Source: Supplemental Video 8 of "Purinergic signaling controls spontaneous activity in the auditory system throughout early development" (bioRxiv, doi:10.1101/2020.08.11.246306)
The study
The authors examine neural activity in the auditory system of mice from late embryonic stages to about the onset of hearing (around P12), using isolated cochleae and imaging of the midbrain in living pups.

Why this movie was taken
It is part of the description of the inferior colliculus (IC, auditory midbrain) at different ages. Unanesthetized, head-fixed Snap25-T2A-GCaMP6s pups are filmed through a cranial window by wide-field epifluorescence. GCaMP6s is a calcium sensor in neurons, brighter when calcium rises; the display runs from dark blue to bright green, presumably low to high signal (colour scale not stated). Three panels are stacked: P1 (top), P7 (middle), P13 (bottom), P meaning postnatal day. White ovals in the opening frame mark the left and right IC. Acquisition was at 10 Hz; the last frame is printed '60 s', probably elapsed time, but playback speed is not stated. No scale bar is visible in the frames supplied.

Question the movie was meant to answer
What does calcium activity in the left and right IC look like at each age, in place, timing, extent and brightness, and does it differ between ages?

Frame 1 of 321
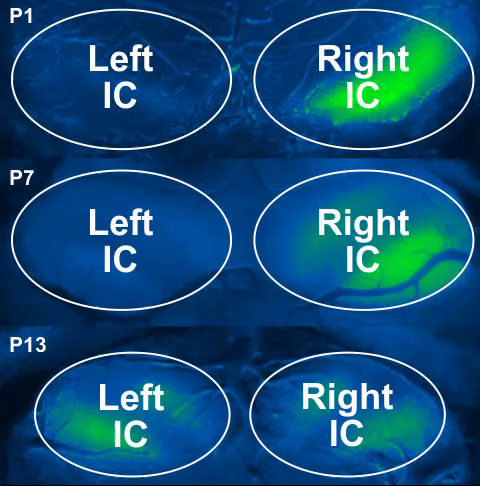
The inferior colliculus (IC) is the midbrain hub where ascending auditory pathways converge, and its neurons are arranged by sound frequency. Before hearing starts, other work shows that inner supporting cells in the cochlea release ATP, which indirectly depolarises nearby inner hair cells (PMC10298803). These excite spiral ganglion neurons in bursts, and the activity travels up the brainstem, mainly to the opposite IC. Neurons from one stretch of cochlea thus fire together without sound, probably helping to refine frequency maps. The movie asks how such population events, reported by neuronal GCaMP6s, change from newborn to just past hearing onset.

At P1, right IC neurons show high calcium along a broad, curved band reaching the lateral side, while the left IC is quiet. This one-sidedness would fit drive mostly from the left cochlea. At P7 the right IC is again active alone, most strongly laterally beneath a surface vessel that blocks the signal. At P13 both lobes are active: the left has a stronger lateral domain and a weaker medial one, the right a fainter lateral domain. Sound could contribute at this age. This labelled picture carries no clock, so it need not be the state in which the recording begins, and it cannot show whether these events are rising or fading; unknown display scaling limits brightness comparisons between pups.

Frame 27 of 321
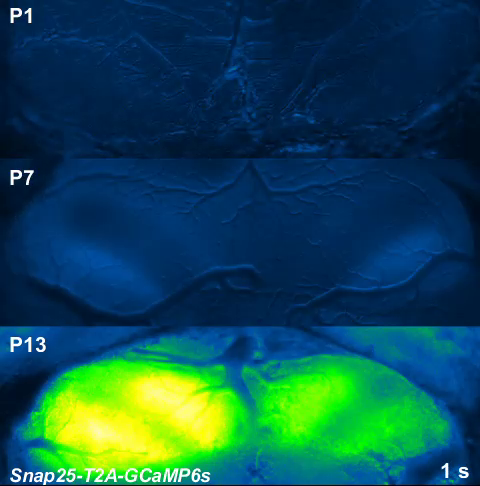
P13 neurons in both ICs are raising calcium together over much of each lobe, while the P7 pair finishes an event and P1 neurons are quiet; the labelled opening picture was held unchanged until the clock started. At P13 the left IC climbs to its peak within about one clock second, strongest in lateral and medial bands. The right IC starts medially, then its lateral part joins in. Such breadth suggests input spanning many sound frequencies, but spontaneous drive, ambient sound and arousal cannot be separated; tissue beyond the IC also brightens a little, so part may be shared brain activity, scattered light or movement.

At P7, mirror-image oblique bands, the right one brightening briefly and staying stronger, fade together by 1 s. A burst in one cochlea reaching both ICs, favouring the opposite side, would explain this, here probably the left cochlea. GCaMP6s decays slowly, so firing probably ended earlier than the signal.

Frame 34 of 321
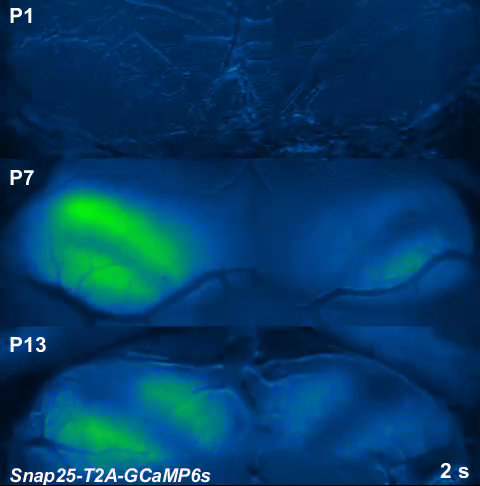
At P7, left IC neurons start a new event favouring the side opposite the last one, probably because the right cochlea now supplies the stronger drive. From near baseline, calcium rises first in an oblique anteromedial band, then in a second, more posterolateral band, and both broaden within about one clock second. In hearing mice, a single tone can activate paired bands in the dorsal IC, so two bands need not mean two active cochlear sites. The right IC shows weaker mirror-image bands, its posterolateral one strengthening last; this fits bilateral projections from one ear, though a separate left-ear burst is possible.

At P13, calcium falls in both lobes, with a brief plateau and slight rebrightening, perhaps from a weaker second input. The diffuse signal fades first, in the IC and surrounding tissue, leaving paired medial and lateral bands. A shared component over a banded auditory response would explain this, but simple decay from a high peak could look similar. P1 neurons remain quiet.

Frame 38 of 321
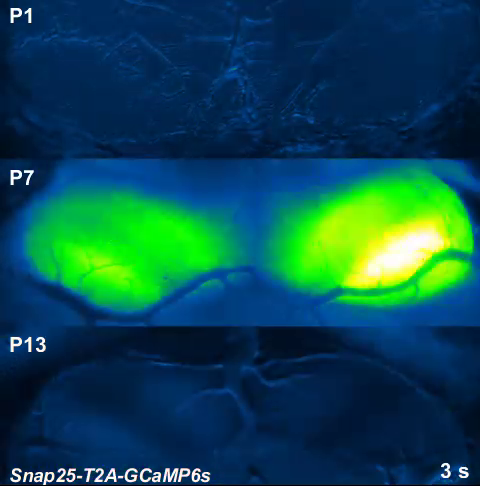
P7 neurons in the right IC now overtake the left, so a second drive, probably a left-cochlear burst, seems to overlap the right-cochlear event. Within about one clock second, right IC calcium climbs in the posterolateral band, then in the anteromedial band, and then the gap between them and most of the lobe fill in. The left event began in the opposite order, so this drive may favour a different frequency region. Scattered light and display saturation probably exaggerate its final breadth.

In the left IC, the anterior end of the first-active band dims while the posterolateral band and medial side strengthen. That is expected if the first input wanes as the second arrives through the weaker same-side pathway, though a shared central or arousal input could also contribute. The earlier weak right posterolateral signal was therefore probably this burst's onset rather than only spread from the right ear.

P13 neurons return almost to baseline in both lobes, showing that their drive has ended. P1 neurons remain quiet.

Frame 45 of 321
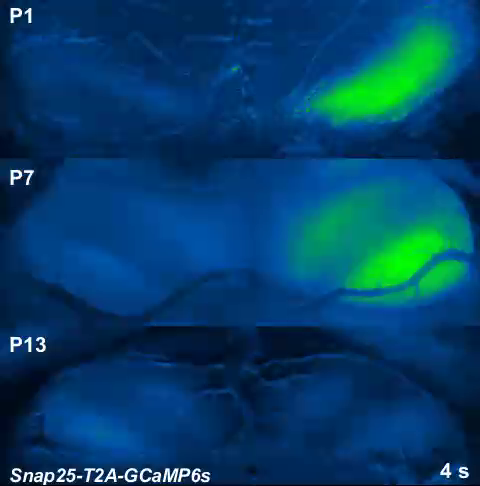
P1 neurons in the right IC fire their first clear event since the clock began, probably driven by a burst in the left cochlea. Calcium rises along the whole curved band in step and reaches its peak within about one clock second, so neurons along it were probably recruited together rather than by a slowly spreading wave. A much weaker mirror-image band in the left IC fits the lesser same-side pathway. Only one band is evident on each side, unlike the P7 pair; immature circuitry or a different cochlear source could explain this. The P1 opening still matches this moment closely, so it most likely showed this same event rather than an earlier one.

At P7, right IC calcium peaks and then falls, separating again into two bands, with the posterolateral one persisting. The left returns almost to baseline sooner, as expected from its weaker final drive.

P13 neurons begin a faint new event in the left lateral band, followed by weak bands medially and in the right lobe, suggesting bilateral recruitment.

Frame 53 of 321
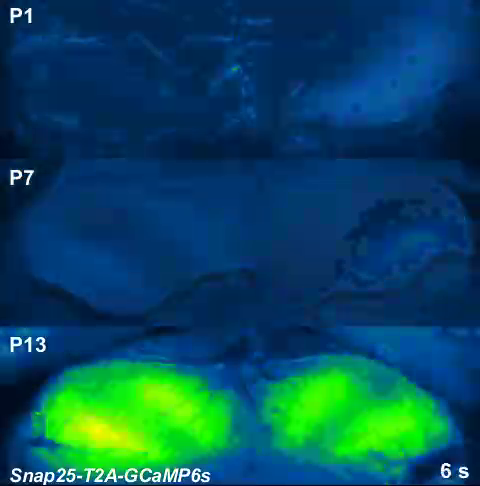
P13 neurons in both ICs turn the faint event into a strong bilateral one. Calcium climbs nearly in step across the lobes within about half a clock second, strongest in medial and lateral bands and highest in the left lateral band. Because bands stand out before the gaps between them fill, this supports a banded auditory response with a broader component. Calcium then dips slightly, most clearly in the right lobe, and rises again with wider filling, which suggests renewed drive before GCaMP6s could clear. Tissue beyond the IC brightens too, so ambient sound, both ears bursting and arousal or movement remain possible.

At P7, the right IC falls almost to baseline, then a short stretch of its posterolateral band briefly reactivates without a clear left counterpart. A small left-cochlear burst, recruiting a restricted group of neurons, would explain this.

P1 neurons in the right IC lose calcium along the whole band together, with no travelling front, as expected when a shared drive stops.

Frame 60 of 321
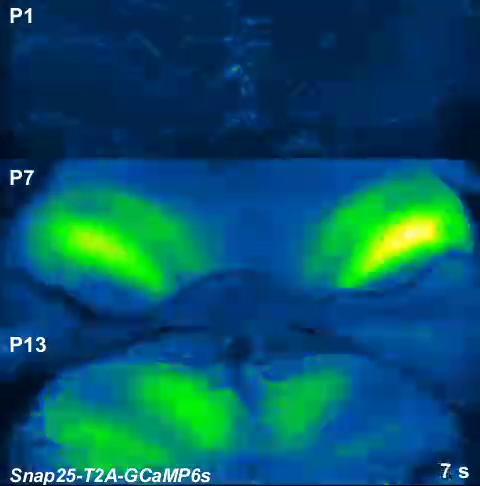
P7 neurons in both ICs fire a new, nearly synchronous event, strongest in the right lobe, probably from a large left-cochlear burst reaching both sides. A weak posterolateral signal begins on both sides within about 0.2 clock seconds; calcium then climbs steeply in mirror-image bands within about half a clock second and holds near its peak. The small right-sided reactivation had already faded before this start, so it was probably a separate, minor burst. The anteromedial partner stays much weaker, so this burst probably engages a different frequency region or input balance from the earlier two-banded events; simultaneous bursts in both ears remain possible.

P13 neurons peak in broad bilateral activity, then lose calcium unevenly. The right lateral domain and the gaps fade early, while both medial bands and a weaker left lateral band persist. This suggests that drive ended at different times across the frequency map, although unequal peaks could also contribute. Surrounding tissue stays bright as the right lateral domain starts to fall, then dims.

P1 neurons return to baseline.

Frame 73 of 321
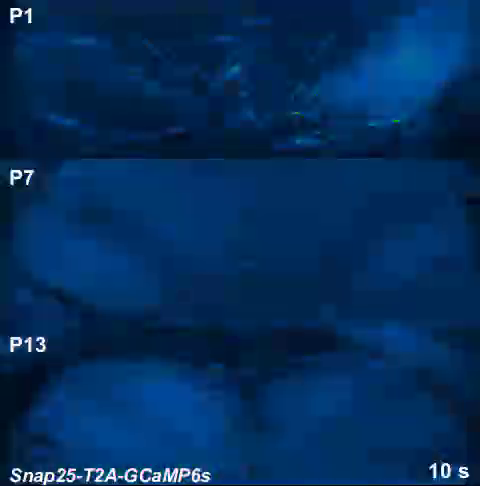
P13 neurons in both ICs are driven again before the last event has cleared, reaching about the same height as that event. After a brief low, calcium recovers in the medial and lateral bands, including the right lateral domain that had faded early, then jumps within about 0.2 clock seconds until the gaps fill. That domain's return points to fresh input rather than slow decay. The bands persist at the peak and most of the rise stays within the lobes, which favours strong bilateral auditory drive, though sound, spontaneous bursts and arousal remain inseparable. Both lobes fall almost to baseline within about one clock second, the right slightly sooner.

At P7, calcium fades first in the left IC and outlying parts of the right; the right posterolateral band lasts longest, supporting the stronger left-cochlear drive proposed earlier.

P1 neurons in the right IC show a weak, brief, mainly lateral rise, already fading, without a clear left counterpart. A small left-cochlear burst could explain it, but edge-like flicker near vessels makes movement a possible contributor.

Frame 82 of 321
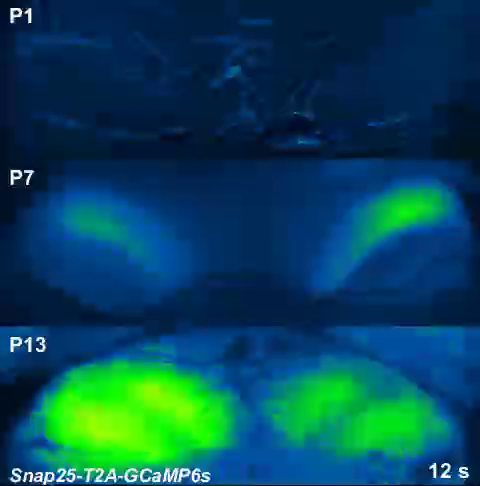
P7 neurons in the right IC fire a new event confined mainly to the anteromedial band, the reverse of the preceding, mainly posterolateral event. This probably reflects a left-cochlear burst at a different site along the frequency axis. Calcium rises along the band's length, most strongly at its lateral end, and peaks in about half a clock second. The left IC's mirror band lags and is still climbing as the right begins to fall. A simple same-side share should fade with the right, so an overlapping right-cochlear burst is likely, though slower weak recruitment is possible.

P13 neurons fall back to about the low last seen near 3 s, then both lobes jump to high calcium within about 0.4 clock seconds, as steeply as most earlier rises. The left fills broadly; the right keeps two weaker bands. Abrupt, synchronous drive would fit ambient sound, but brightening of surrounding tissue leaves arousal or movement possible.

P1 neurons decay smoothly to baseline while edge flicker near vessels persists, favouring real calcium activity in the last weak event.

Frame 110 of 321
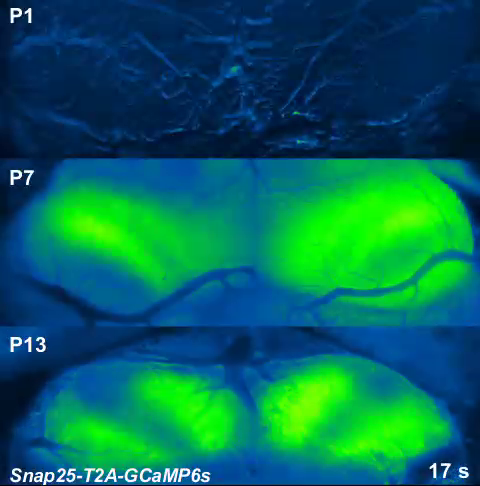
P7 neurons in the left IC continue the delayed event while the right falls almost to baseline, supporting a separate, overlapping right-cochlear burst. The left clears, then refires at the lateral end of the same band with only a faint right counterpart, and again weakly and more broadly near 16 s, so smaller right-cochlear bursts probably recruited fewer neurons at similar frequency regions.

Both P7 lobes next go from faint bands to a broad bilateral event in about one clock second, though one no wider than that at 3–4 s. The right lobe nearly fills, while the left keeps a dominant anteromedial band and a weaker posterolateral part. Large bursts in both ears could explain this, but brightening of the midline and tissue beyond the IC also suggests scattered light, movement or wider brain activity.

P13 neurons dip, then peak twice more bilaterally, the first time, near 13 s, more strongly than ever. Before the second peak, near 17 s, the left lobe almost clears while the right stays weakly active, so the two sides are not locked together. That last peak is already shrinking back to paired bands.

P1 neurons remain quiet.

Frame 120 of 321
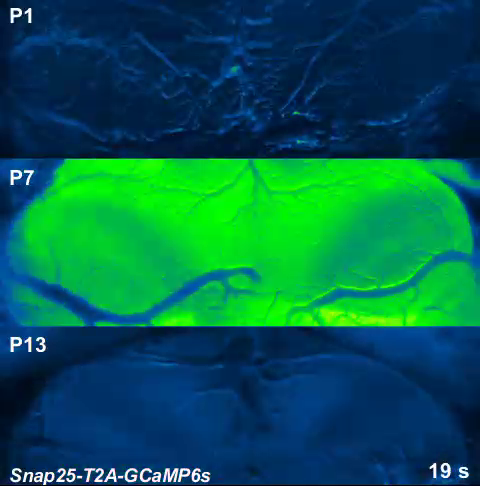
P7 neurons beyond the IC now produce a signal unlike the banded events. First the left anteromedial band peaks while the right IC is already fading, consistent with a later, stronger right-cochlear burst; then both lobes decline. Within about 0.4 clock seconds the midline and the tissue anterior and posterior to the IC light up together, and the IC lobes become dimmer than their surroundings. A cochlear burst should do the reverse, so this is probably widespread activity linked to movement or arousal, with scattered light filling the lobes. The reversed contrast argues against a uniform light change, but bright vessel edges suggest that movement or a focus shift contributes. The right lobe darkens first, as its preceding event had largely ended, and the left follows.

P13 neurons dim, rebrighten briefly, mainly in the left IC, then fall low in both lobes, though not as low as at 11 s. The right clears first, again showing partly independent drive, and the train of events pauses.

P1 neurons remain quiet.

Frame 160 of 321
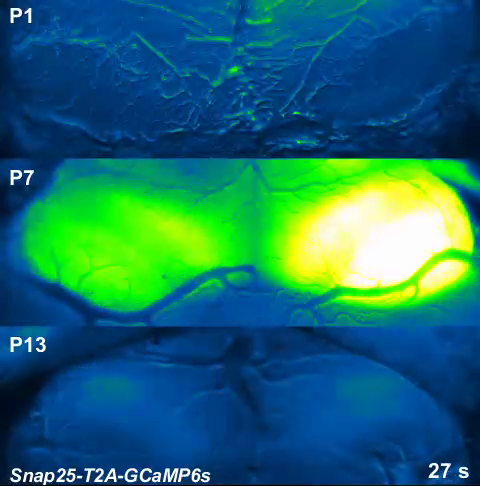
P7 neurons return to banded auditory activity, ending with the strongest event so far, probably a massive left-cochlear burst. By 21 s the widespread signal has gone and paired bands are visible, supporting a transient event separate from IC drive. At 22 s both lobes fire; the left then wanes while the right climbs on, its main band saturating the display at 23 s, probably from further left-cochlear drive. At 25 s the left dominates, with its bands farther apart than at 22 s. In hearing mice, tuning rises in both directions away from a central low-frequency strip (PMC6834370), so this burst probably engages a higher-frequency region. The right then overtakes it and saturates a larger area by 27 s, while tissue posterior to the IC stays low, unlike at 19 s.

P13 neurons fire broadly in both lobes at 21 s, the left leading by about 0.2 clock seconds, then weakly at 23 s with the right outlasting the left, and left-dominant at 26 s. This swap makes purely shared arousal unlikely. By 26 s activity lies in the strip between the earlier paired bands, which fits a shift toward lower frequencies.

P1 left IC neurons show a faint lateral rise at 22 s, possibly right-cochlear drive. The later panel-wide brightening, with sharp vessel edges and no band, points to movement, perhaps with wider brain activity.

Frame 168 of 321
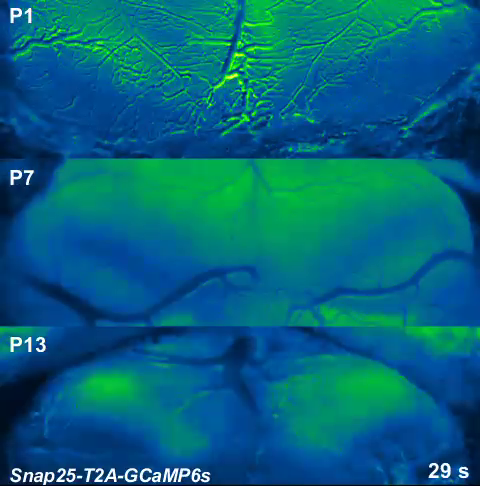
P7 neurons end the strongest IC event while a second widespread signal begins. The left lobe falls quickly back to bands, and the right leaves saturation more slowly, its posterolateral band lasting longest. Then, within about 0.2 clock seconds, the midline, anterior tissue and tissue behind the IC jump in signal while that right band is still falling. As this fades, oblique zones within both lobes drop below their surroundings, as at 19 s. Both widespread signals followed large IC events, so strong bursts might trigger arousal or twitching, but two cases could be coincidence.

P13 neurons fall low, then fire a bilateral event within about 0.6 clock seconds. Each lobe is active along a strip from anterolateral to posteromedial, patchier on the left and more diffuse on the right, while the posterolateral zone that was strong in the first events stays dark. In hearing mice, a strip of this orientation is tuned to low frequencies (PMC6834370), so a lower-frequency region is probably driven. Tissue beyond the IC also brightens, so arousal or movement could contribute.

P1 shows an abrupt brightening, far stronger than the earlier gradual one, mainly at the midline and anterior to the lobes, without an IC band. Vessel edges appear in sharp relief at the same moment, pointing to tissue displacement; the diffuse anterior part could include real neural activity.

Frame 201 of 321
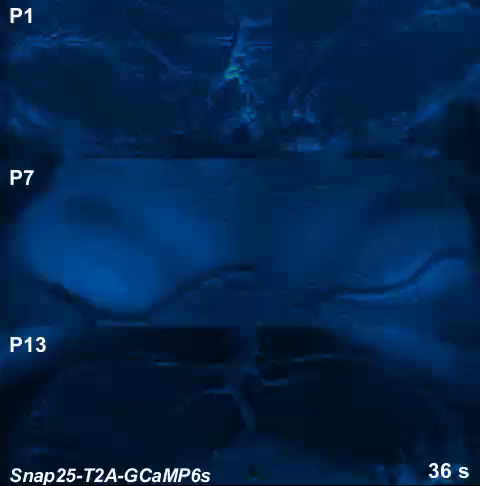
P7 neurons return to cochlear-type banded firing once the widespread signal clears, within about one clock second. At 31 s the right IC fires alone in an anterior band, strongest laterally, which fits a confined left-cochlear burst. By 32 s this has faded and a more posterolateral band starts in both lobes. By 33 s it is intense on the left, with a weaker anteromedial partner and a dimmer mirror-image pair on the right, so the right cochlea probably dominates now. At 34 s the band dims while left tissue posterior to it fills in, perhaps by later recruitment; by 36 s only a left-biased residue remains.

P13 neurons lose the left lateral response first while the right stays broad, then refire weakly, mainly on the left. At 33 s tissue behind the lobes outshines them, resembling P7's widespread signal but without a strong preceding IC event, which weakens the idea that strong bursts trigger it. The whole P13 field then drops, leaving vessels brighter than tissue; movement or blood-flow changes may add to falling calcium.

P1's brightening fades, leaving no IC event.

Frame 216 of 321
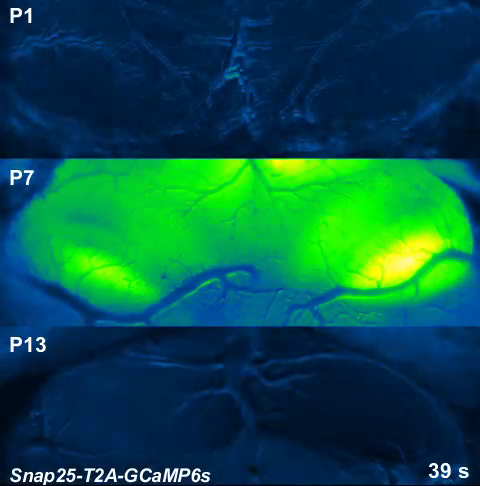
P7 neurons break a brief quiet spell with a right-dominant IC event that merges with widespread activity, probably a left-cochlear burst coinciding with movement or arousal. Calcium sinks to a low near 37 s, then rises in the right posterolateral band and shortly afterwards in its weaker left mirror image. More anteromedial parts of both lobes follow, and within about 1.3 clock seconds of the first clear rise most of the field is bright.

Anterior midline tissue begins brightening almost with the right band and becomes intense, so it is unlikely to be merely light scattered from the IC. Unlike at 19 s, the IC bands stay above their surroundings, which points to auditory drive added to a wider signal; sharp vessel edges suggest movement contributes. This near-joint onset further weakens the idea that a strong IC event must come first, and a shared trigger becomes plausible.

P13 neurons show only a slight, diffuse recovery without bands, so their pause continues. P1 neurons show no IC event.

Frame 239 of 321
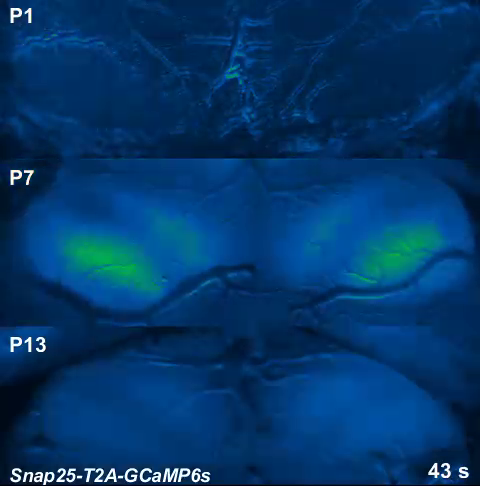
P7 neurons keep firing in IC bands after the widespread signal collapses, which supports two overlapping processes. Anterior midline calcium peaks at 39 s and is nearly gone by 42 s, while the bands persist. The left posterolateral band brightens from 40 to 41 s even as surrounding tissue dims, and the right band declines, so a fresh right-cochlear burst probably takes over. The left then decays. By 43 s the right band has rebrightened slightly and its anteromedial partner has reappeared, suggesting a small left-cochlear burst.

P1 neurons in the left IC fire their clearest left-sided event so far. Calcium rises across the lateral lobe at 40 s and fades smoothly by about 42 s. The right stays quiet, as expected for a right-cochlear burst, and the confinement to one lobe argues against movement.

P13 neurons sink again to the low first reached at 35–36 s, then both lobes brighten diffusely by 43 s, slightly more on the right. Without bands, and with surrounding tissue brightening, weak auditory drive and arousal or movement remain possible.

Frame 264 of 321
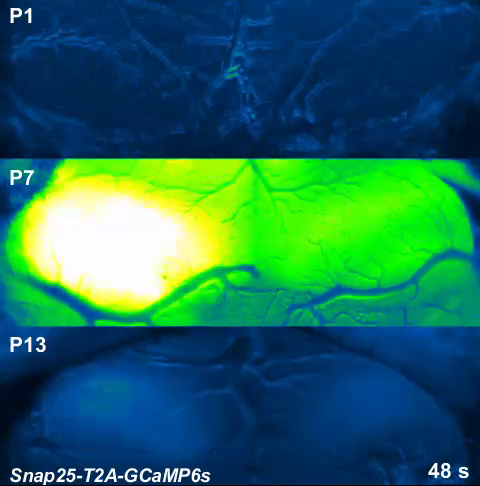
P7 neurons in the left IC build through repeated drive, probably from the right cochlea, into the strongest event so far. After both lobes fade by 44 s, the left fires broadly at 45 s while the right is almost quiet. At 46 s activity narrows to a more anterior band, then at 47 s the posterolateral region peaks and weak paired bands appear on the right. This shifting emphasis suggests successive bursts at different cochlear sites. Anterior midline calcium rises only after the left IC is active; within about one further clock second the field brightens and the left lobe saturates about twice the area the right did at 27 s, so movement or arousal probably adds to auditory drive, and scattered light exaggerates the extent.

P13 neurons fire in the right IC alone at 45 s, then in both lobes at 46 s along the strip between the early bands, and last on the left. Such a one-sided onset strongly favours ear-specific input over shared arousal, though sound remains possible.

P1 neurons show no clear IC event, only a faint rise in the left lobe and the tissue anterior to it near 46 s.

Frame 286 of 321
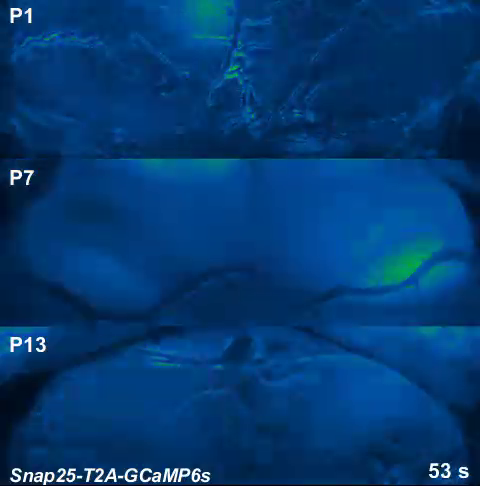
P13 neurons now fire in one IC and then the other, the clearest sign yet of ear-specific drive. The left lobe responds broadly at 49 s, from its anterolateral to its medial side with the posterolateral corner weakest, and fades. Just over one clock second after that peak, the right fires broadly while the left is low. Weak bilateral patches follow, then both quieten.

P1 neurons in the left IC fire their strongest left-sided event, probably from a right-cochlear burst. A curved band rises together, peaks at 50 s and is nearly gone by 52 s, mirroring the earlier right-sided band. As it fades, a separate patch anterior to the left lobe brightens and outlasts it. This is probably superior colliculus, where retinal waves are seen in similar recordings (PMC8079389).

P7 neurons in the left IC dip into two bands and refill before falling, suggesting renewed drive. The right posterolateral band strengthens as the left declines, probably from a left-cochlear burst, and remains at 53 s after the widespread signal clears. An anterolateral left zone dims first and ends below its surroundings, perhaps from suppression or lack of drive.

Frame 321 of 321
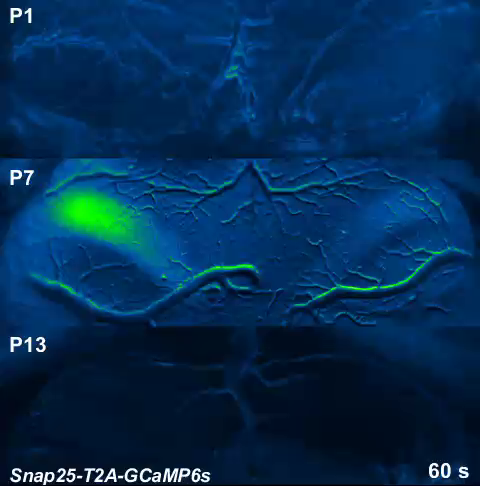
P7 neurons end the recording with a large event that passes from the right IC to the left, probably from a left-cochlear burst overlapped by a later right-cochlear one. Activity leaves the right posterolateral band for an anterior band before 54 s; only then does an abrupt, weaker widespread signal appear, clearing by 55 s, so that IC event came first. The right band then surges at 56 s with a weaker left mirror; by 58 s the left peaks as the right collapses. The left's strongest response lies in the anterolateral zone that was dim at 53 s, arguing against lasting suppression there. Vessel relief begins with the widespread signal and outlasts it, suggesting displacement.

P13 neurons fire broadly, mainly in the right IC, at 54 s, then sink to a low that is the deepest yet on the right and matches the 35–36 s low on the left; blood flow or movement may contribute. At P1, the anterior patch fades and a weak lateral right IC event appears at 58 s, almost gone by 60 s.

Across these three pups, events are sparse and mostly one-sided at P1, strong and banded at P7, and frequent and often broader at P13.

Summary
Before hearing, other work shows, cochlear supporting cells release ATP, which indirectly excites inner hair cells (PMC10298803); the resulting bursts reach the IC, mainly on the opposite side. Cochlear origin is inferred here, as the movie shows only IC calcium.

At P1, IC neurons fired rarely along one curved lateral band that rose together: right-dominant at about 4–5 s, weakly right-sided at 10 and 58 s, faintly left-sided at 22 s, and clearly left-sided at 40 and 50 s. At P7, neurons fired strongly in oblique, often mirror-image bands whose position and dominant side changed, as expected if bursts arise at different sites in either cochlea. The right lobe saturated the display at 3, 23 and 27 s, the left over a larger area at 48–50 s; the left dominated the final event at 58–60 s. Widespread signals near 19, 28, 39, 48 and 54 s probably added movement or arousal. At P13, both lobes fired repeatedly and broadly through about 18 s, most strongly near 13 s, then more weakly and intermittently, sometimes one side at a time (45 and 49–51 s), with deep lows at 35–37, 39–41 and 60 s.

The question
The movie answers partly. P1 activity is sparse, mostly one-sided and confined to a single broad band (frame 45; the still in frame 1 shows this same event). P7 activity is frequent, intense and banded, usually bilateral with one side stronger (frames 60, 110, 160, 264). P13 activity comes first in closely spaced bilateral events with paired medial and lateral bands that often fill much of each lobe (frames 53, 89, 105), followed by weaker events and long pauses (frames 216, 321). Place, timing and extent clearly differ among these recordings. Brightness cannot be ranked, because display scaling is unknown, and one pup per age over one minute cannot establish a developmental trend. Other recordings in groups of pups found few, small events at P0–P1, more at P6–P7, most at P11–P12 and a drop at P13 (PMC8079389), which fits the first two ages and leaves this P13 pup's busy opening either variable or partly sound-driven.

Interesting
First, bands shift within each pup. P7 bands change position and spacing (22 versus 25 s). At P13, early events show two bands with a gap between them, whereas events from about 26 to 47 s mostly fill that gap, a strip from anterolateral to posteromedial. In hearing mice such a strip is tuned to low frequencies, with tuning rising on both sides (PMC6834370), so drive probably moved toward lower-frequency regions. Confidence is high for the shift, moderate for its meaning. Mapping bands against tones in the same pups after hearing onset would test this.

Second, widespread P7 signals sometimes leave IC zones darker than their surroundings (19 s). Arousal, twitching or suppression of auditory neurons could contribute, but sharp vessel edges implicate movement. In the companion P7 movie (Supplemental Video 9), the control pup shows no such signal in a minute while the α9 gain-of-function pup does, so it is neither unique to this pup nor constant. Confidence is low. Muscle recording, motion correction and a calcium-insensitive reference channel would separate these.

Third, P13 lobes fire independently at times (45, 49–51 s), suggesting ear-specific drive around hearing onset. Elsewhere, left–right coupling falls by P11–P12, and at younger ages it depends on efferent receptors on hair cells (PMC8079389), so bilateral P7 events may reflect coordinated cochleae as well as one ear reaching both sides. I am fairly confident of the asymmetry, not its source. Recording in silence and removing or silencing one cochlea would distinguish spontaneous activity from sound.

